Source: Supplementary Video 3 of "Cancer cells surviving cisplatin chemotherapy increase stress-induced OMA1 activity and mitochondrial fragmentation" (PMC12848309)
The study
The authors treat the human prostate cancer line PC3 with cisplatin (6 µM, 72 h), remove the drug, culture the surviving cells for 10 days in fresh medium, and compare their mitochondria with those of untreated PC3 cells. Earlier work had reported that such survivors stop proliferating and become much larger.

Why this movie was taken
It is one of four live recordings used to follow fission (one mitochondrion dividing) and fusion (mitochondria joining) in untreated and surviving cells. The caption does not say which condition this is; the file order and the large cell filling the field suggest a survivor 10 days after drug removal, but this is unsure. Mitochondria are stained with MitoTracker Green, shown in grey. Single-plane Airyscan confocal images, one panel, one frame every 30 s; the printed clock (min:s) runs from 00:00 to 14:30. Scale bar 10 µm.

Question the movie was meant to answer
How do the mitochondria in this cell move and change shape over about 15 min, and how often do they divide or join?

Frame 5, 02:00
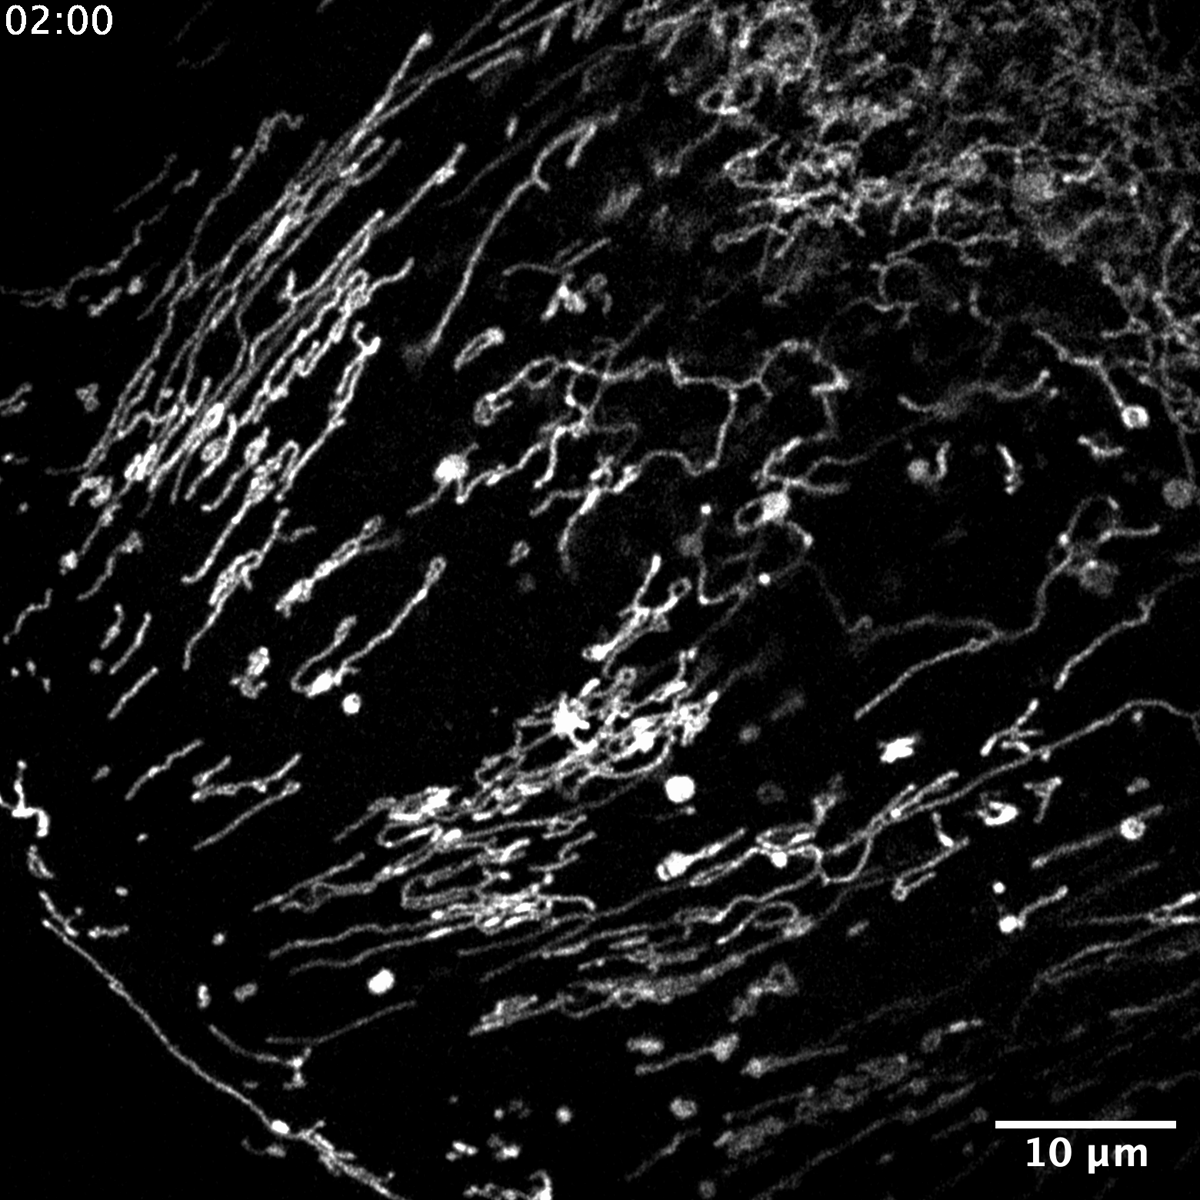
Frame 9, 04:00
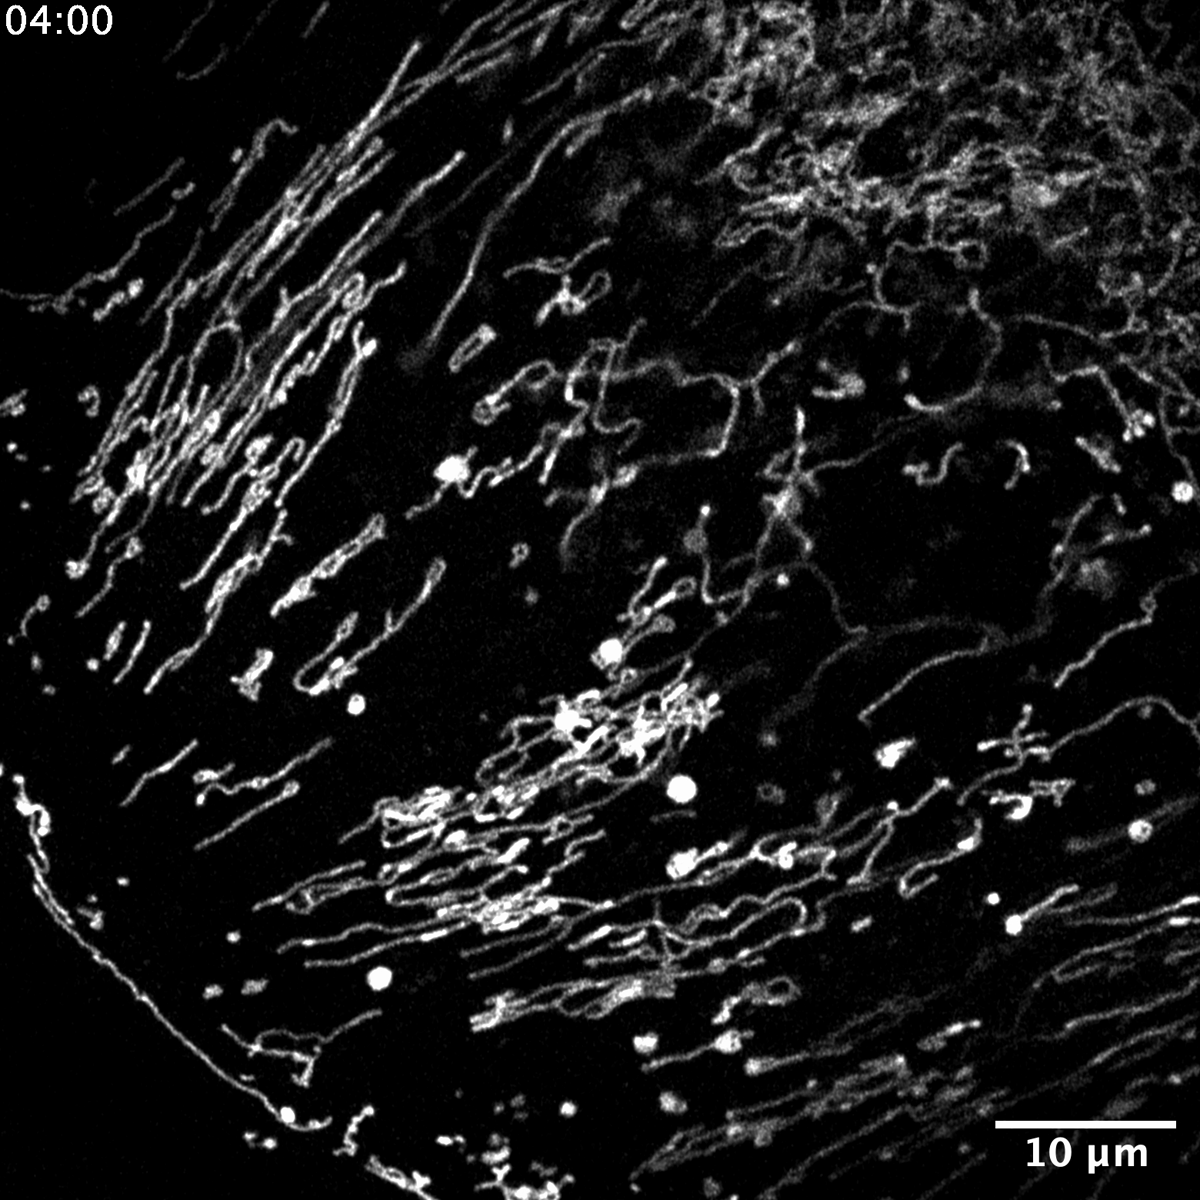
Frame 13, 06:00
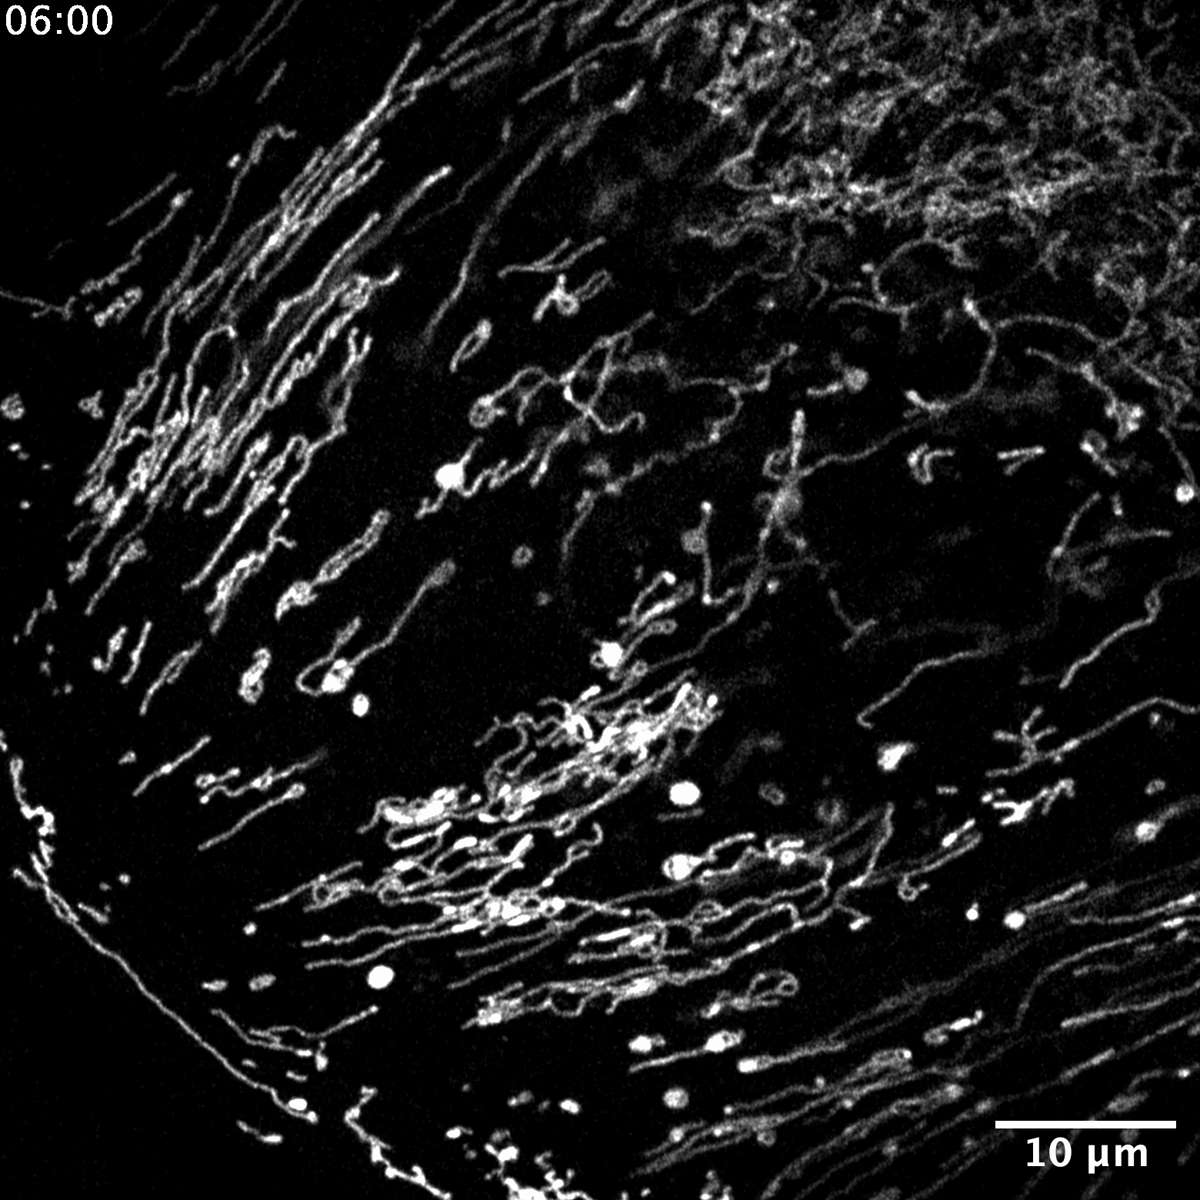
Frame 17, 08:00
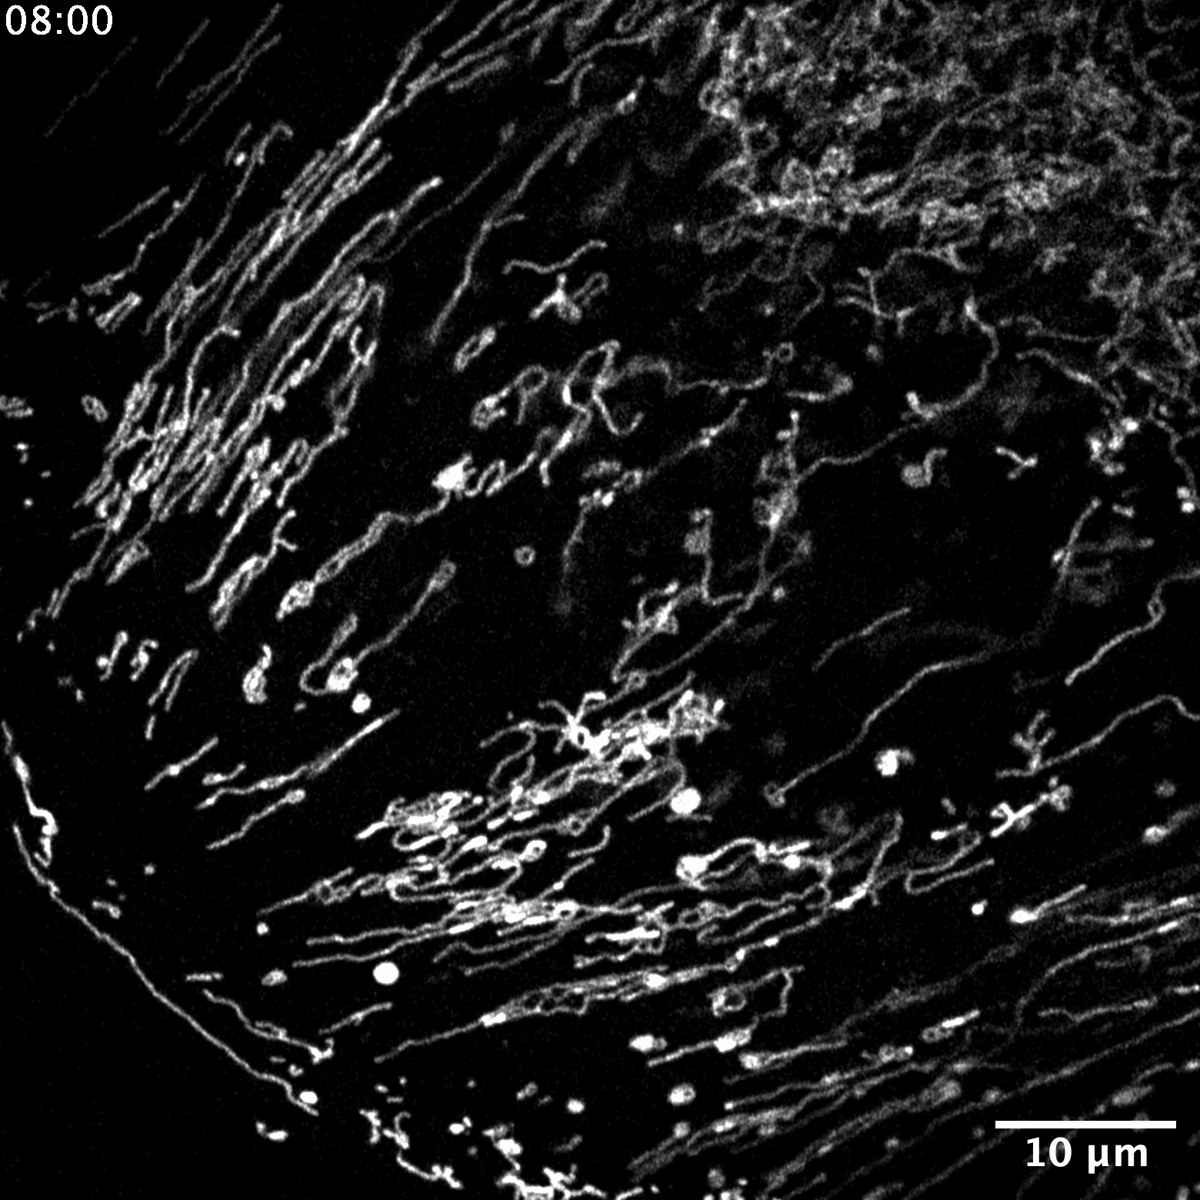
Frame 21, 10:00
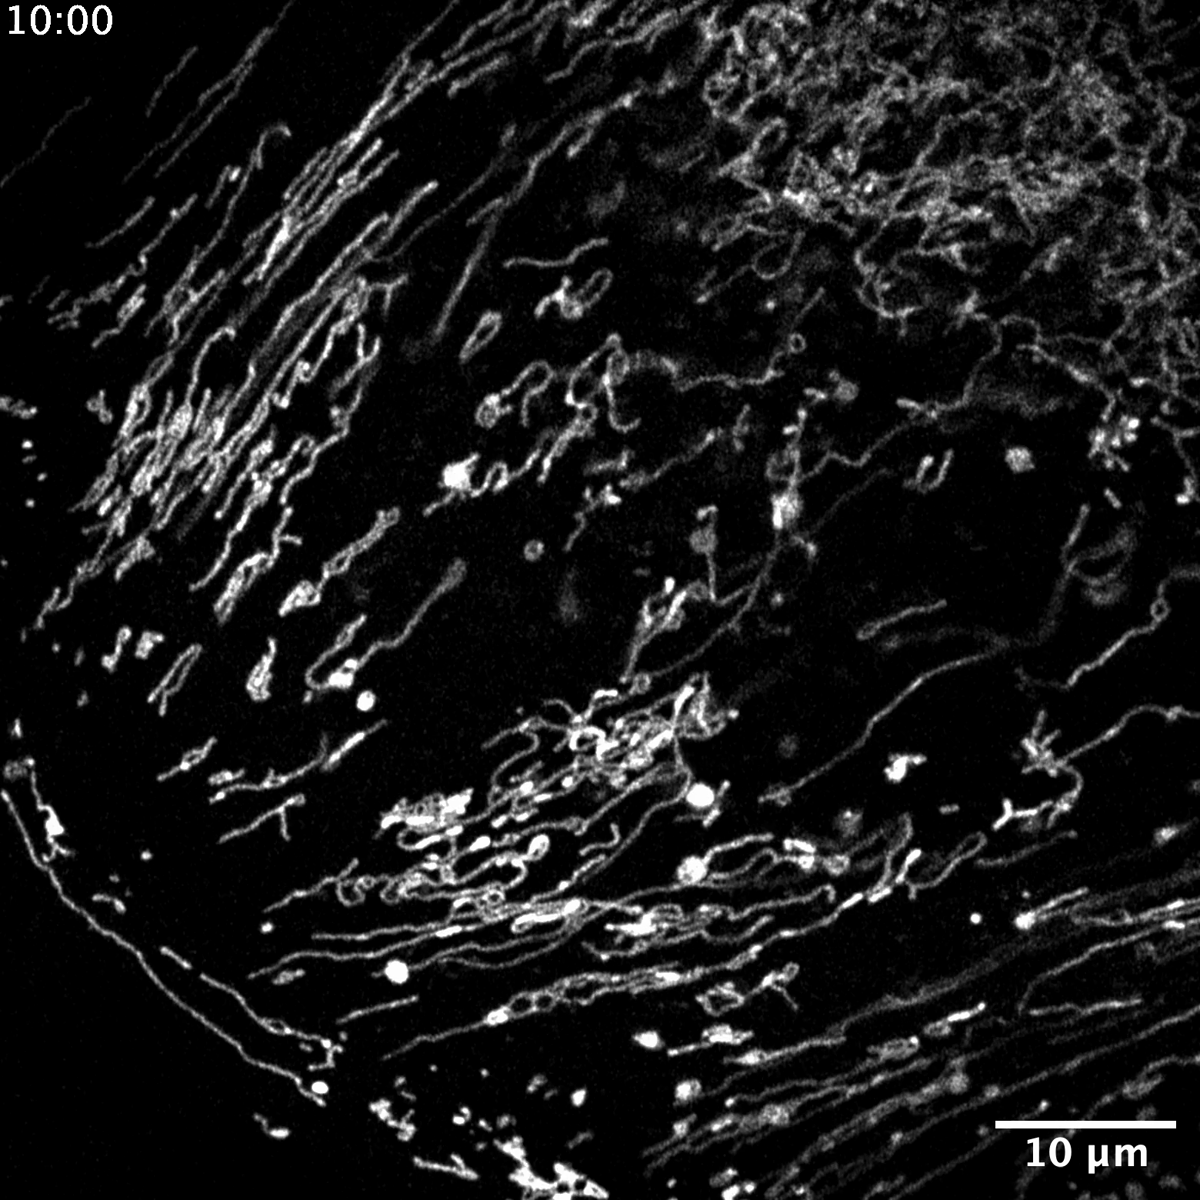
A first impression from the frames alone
One mitochondrion rounds up and reopens repeatedly while its neighbour does the opposite. Seen: the hooked mitochondrion opens at 04:00, is round at 04:30, a loop at 05:00, partly round at 08:00 and a horseshoe at 10:00. Its neighbour rounds up by 09:00 and stays round. Opposite changes a few µm apart argue against a cell-wide osmotic or light response. Inference: each organelle may have its own swelling or tension cycle, for example local Ca2+ or permeability flickers, or loss and recovery of a motor or ER tether. Repeated cycling of one organelle over minutes would be unusual and could be a trait of drug survivors. Tight coiling seen in one plane is an alternative.

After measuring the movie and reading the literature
One mitochondrion repeatedly balls up and reopens
In one cell, probably a drug survivor, one arm of a small mitochondrion was a ball three times and a tube after each, while a neighbour 5 µm away stayed thin and then became a ball within 30 seconds; whether the balls are swollen, flattened or coiled could not be decided.

What is seen. In a thin, open part of a very large cell, a hooked mitochondrion carries a ball on one arm until 03:30, is a tube at 04:00, a ball at 04:30, a folded loop from 05:00, a ball at 07:30-08:00 and an open horseshoe to the end. That is three ball phases in one organelle. Width and skeleton length change in opposite senses each time. Only one arm rounds, not the whole organelle as first described. A neighbour 5 µm away is thin and branched to 08:30 and a ball from 09:00 on. A third, Y-shaped mitochondrion draws its tail into a ball between 12:00 and 14:00, and a fourth goes from ball to beaded cluster early on. So closing and opening are both seen, but the repeat is in one organelle of one cell.

What was tested. Timing: the switches are scattered, which argues against one cell-wide trigger. Focus: the first opening coincides with a 5% grey step and a fall in the hook's signal, so focus may contribute there; later switches have no such step. Coiling: the neighbour's ball keeps no internal pattern between frames whereas visibly folded tubes do under the same test, but the hook's ball keeps some, so coiling remains open for the very organelle that repeats. Swelling: an early model seemed to favour it, but with measured tube lengths a swollen sphere should lose 18-45% of its signal in one plane, and the signal instead rises by 11-17%. A flattened disc fits better, or the tube was partly out of plane. I therefore do not claim swelling.

Other movies. I found no repeat in three. Balls on tubules occur in survivor-like Video 4 and in untreated-like Video 1. Balls are denser in Videos 3 and 4, but the detector misses them in dense networks and the conditions are unlabelled, so I make no claim about survivors as a group.

Print. The paper uses these movies for fission and fusion rates (Fig. 4). Figs 1-3 and supplement pages 1-4 do not show the event. Repeated individual rounding and re-elongation is already reported in neurons with redox sensors, and fission-free rounding after an uncoupler. What is left is a new cell type and a single-arm case. Cause is untested: potential, Ca2+, pore opening, tether or motor loss and local light all remain possible.

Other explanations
1) Tight coiling/folding of a constant-width tube (p about 0.25). For: hook visibly folds f11-15 just before balling; hook ball keeps some texture; signal conserved as a coil predicts. Against: neighbour ball has no lasting texture where the control folds do; third absorbs its tail smoothly. A coil rearranging within 30 s or below resolution is not excluded.
2) Focus or tilt (p about 0.1 as main cause). For: 5% grey step at f8/9 and a 17% fall in hook signal with the first opening. Against: later switches have no step; neighbour closes with a signal rise; stalk stays sharp.
3) Light damage as trigger (p about 0.25, compatible with the main reading). For: neighbour and third close late. Against: hook is a ball at f1 and ends open; the fourth opens early. One fibroblast study saw no light-induced pearling with MitoTracker Green (PMC11853634). Local light effects untested.
4) Cell-wide osmotic change (p <0.03): three organelles switch at different times and in different directions.
5) Fission or removal (p <0.05 for the hook, which reopens); not excluded as the later fate of the neighbour and third, which end as balls.

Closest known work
NEAREST, PMC4802380 (opened, passages): single neuronal mitochondria show one, two or multiple oxidation events with shortening and re-elongation; short ones round up and re-elongate, long ones pearl. Same: repeated, reversible, individual rounding over minutes. Left as new: PC3 cell (probable cisplatin survivor), one arm of a branched/hooked organelle; no redox evidence here.
PMC5762872 (opened, passages): CCCP turns most tubules into globes within minutes without fission. Differs: induced, population-wide.
PMC12211560 (opened, passages): sphere-tubule model at preserved area, cristae folding; example under light damage. Differs: model and one-way rounding in passages read.
PMC11853634 (opened, passages): reversible light-driven pearling with red dyes, not MitoTracker Green.
PMC3981180, PMC5331265 (not opened, abstract openings): OPA1-linked flashes; lead only. PMC13158425 (not opened): metabolism of cisplatin survivors.

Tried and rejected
Matrix swelling at constant membrane area: my first model (tube 4.4 µm by 0.36 µm) seemed to support it; with measured lengths 3.0-4.3 µm and widths 0.30-0.42 µm, signal and area disagree, so the claim is withdrawn to 'possible'. Compact sphere of unchanged volume: disfavoured (predicted radius 0.47, core/tube 1.8-2.4; seen 0.70, about 1); a flat disc of unchanged volume is not disfavoured. No-lasting-texture test: passes for the neighbour with positive control, does not pass for the hook ball. Duplicate frames, bleaching, drift: rejected. Cell-wide synchrony: rejected. Focus: not rejected for the first opening. Ball census: the detector did not list the hook ball or the fourth as tracks, listed clumps such as (896,750), and is blind in dense networks, so it cannot establish absence. First census run gave no output.

